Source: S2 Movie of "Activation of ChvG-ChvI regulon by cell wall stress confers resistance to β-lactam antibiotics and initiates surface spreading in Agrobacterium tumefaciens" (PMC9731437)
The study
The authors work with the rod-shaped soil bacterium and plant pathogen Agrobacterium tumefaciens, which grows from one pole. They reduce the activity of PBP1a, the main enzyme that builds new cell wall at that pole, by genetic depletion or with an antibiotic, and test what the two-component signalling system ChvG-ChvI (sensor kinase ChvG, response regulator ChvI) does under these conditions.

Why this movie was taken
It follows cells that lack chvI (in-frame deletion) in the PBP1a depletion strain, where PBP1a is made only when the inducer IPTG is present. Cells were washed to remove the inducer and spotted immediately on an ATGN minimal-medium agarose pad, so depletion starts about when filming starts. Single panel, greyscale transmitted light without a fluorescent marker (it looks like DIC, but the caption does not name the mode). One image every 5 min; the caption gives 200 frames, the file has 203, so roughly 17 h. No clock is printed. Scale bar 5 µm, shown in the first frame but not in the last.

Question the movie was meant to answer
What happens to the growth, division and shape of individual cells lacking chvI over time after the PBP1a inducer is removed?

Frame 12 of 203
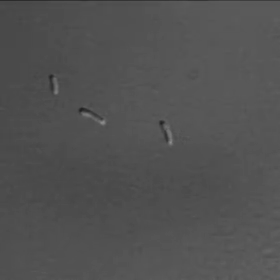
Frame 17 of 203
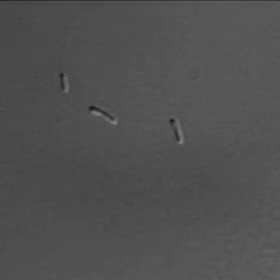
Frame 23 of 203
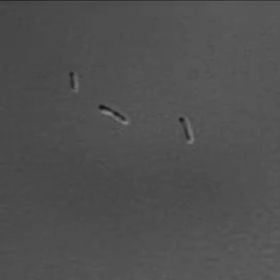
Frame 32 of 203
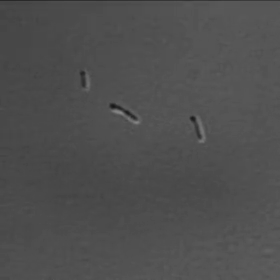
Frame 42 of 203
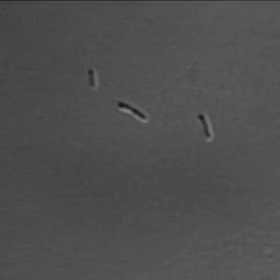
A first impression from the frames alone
Two cells at different lengths slow and stop within the same window, before either doubles. Seen in frames: both cells elongate early. The longest cell's gain falls from roughly 20% over the first 55 min, to about 7% over the next 25 min, about 5% over the next 30 min, and 1 to 2% over the 45 min after that. This is more of a progressive slowdown, probably already begun by 80 to 110 min, than a sudden stop, and note 8 ('a pace much like before') probably understated it. The neighbour stops in the same window with a smaller total gain (about 25% against about 37%). Inference: dilution alone would leave roughly three-quarters of the PBP1a, so the stop looks too early for simple depletion. A shared clock (medium shift, envelope stress without ChvI, PBP1a turnover, pad conditions) fits better than cell-cycle stage or a fixed amount of added wall. It is only two cells on one pad.

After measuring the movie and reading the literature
Two cells stop growing two hours after washing
After the inducer for their main wall-building enzyme was washed away, two of three filmed bacteria lacking a stress regulator grew by about a fifth to a third and stopped within roughly two hours without dividing, and the third never grew, an arrest the authors already describe.

Agrobacterium cells without the regulator ChvI are filmed after the inducer for PBP1a, the main polar wall synthase, is washed out. The first reader saw two cells slow and stop together before doubling. In the pixels this holds for 2 of 3 cells. The longest gains about 19 % in the first 55 min, then 4, 4.5 and 0.7 %, then nothing; its neighbour 16, 4.5, 2.6 and 0.8 %. Breaks fall at 76-78 min in the neighbour and 73-107 min in the longest cell, with a slow tail to about 2 h. Totals are 28-37 % and 15-25 %, and both stay flat to the end. Focus drifts and is reset at frame 53, which blurs the longest cell's timing by about 20 min but does not make the plateau.

The third cell gains 1-3 % in 17 h. So there is no time common to all three, and two cells cannot establish a clock.

What cannot be tested comes first: there is no same-pad control, no movie of this strain with inducer, and no PBP1a level at 1-3 h. The available control is S1, the same depletion with ChvI. Its cell area grows for 6 h without a pause, and 28 of 36 lineages still gain at 110-170 min. But 8 of 36 do not. One of these grew 26 % by 120 min and nearly flattened intact, much like the neighbour here; another never grew. Single arrests are therefore not special to cells lacking ChvI. Three of three would be rare among random S1 lineages (about 1 %), yet one S1 cell and its two nearest neighbours had all stopped, and the crop was chosen by the authors.

The stronger support is in the paper. It says the strain was incapable of one division and arrested and lysed shortly after depletion began, citing this movie. ChvI-less cells grow normally when PBP1a is active, and stop within an hour of a drug thought to target PBP1a. Earlier work found growth rate maintained for three generations of depletion with ChvI; Caulobacter without ChvI is sensitive to similar drugs. I opened seven figures; only S6A shows this strain, at 16 h.

One mismatch: the text names lysis, but none of these 3 cells turns pale; their contrast falls slowly by about a fifth. Abrupt contrast loss occurs in five S1 lineages, with ChvI.

Seen: two stops and one non-grower. Untested: cause, and whether PBP1a was still plentiful. Real and already reported; two cells' timing adds little.

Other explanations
1) Pad, wash or light stress independent of ChvI (about 18 %). For: one of three cells never grows; no same-pad control; S1 cell y280,x868 rises 25.5 to 32.1 px by 120 min and then nearly flattens, contrast intact; another S1 cell (837,758) never grows, intact. Against: the S1 field keeps growing; arrested cells in S6A are separate images. 2) Cell-cycle position as sole cause (about 5 %). For: the longest cell has a mid-cell line or constriction after frame 53. Against: the neighbour stops shorter with no visible constriction. 3) Focus artefact as cause of the plateau (about 2 %): before/after lengths and 150 flat frames speak against it; it only blurs timing. 4) Fixed added wall: increments of about 8.9, 5.2 and 0.5 px (half-max) speak against a common increment. 5) PBP1a turnover, a higher PBP1a need without ChvI, or residual inducer delaying the start: not separable, sub-cases of the main reading.

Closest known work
Nearest: PMC9731437 (source; opened): same strain and movie, reports arrest shortly after depletion with no division. New beyond it: only the per-cell timing (about 75-110 min, tail to about 2 h) and added length of two cells, and the non-growing third. PMC8546619 (opened by passage): PBP1a depletion with ChvI, microfluidic tracking of 12 cells; growth rate maintained for 3 generations, then declining; no chvI deletion; PBP1a loss shown by Bocillin labelling of depleted cells, no early time course in the passages read. PMC9731502 (opened by passage): Caulobacter ΔchvI loses growth and viability with mecillinam, cefsulodin or moenomycin and under osmotic imbalance; same kind of dependence, other species, drugs instead of depletion.

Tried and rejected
First measuring script printed nothing; replaced. The neighbour's half-max length drops to about 21 px at frames 73-79 and 179-186 only in that metric: thresholding failure. Single-exponential fits are worse than broken lines in 7 of 8 fits for the two growing cells (neighbour at half-max is about equal). Against my reading: segmented area of the longest cell still gains 12 % and the neighbour 6 % at 120-180 min; for the longest cell this rides on focus contrast rising from about 15 to 31, for the neighbour contrast is steadier and a slow tail cannot be excluded, though its length is flat. S1 was measured by area, the main movie by length, so the two are not on one scale. S1: 29 of 65 components left out as merged; some single-seed ones hold two cells; frame 38 is another field. My first version said four S1 lineages 'hardly grow': of these, two lost contrast early (411,771 after a first gain; 699,55), one was pale from the start, one stayed intact without growing.

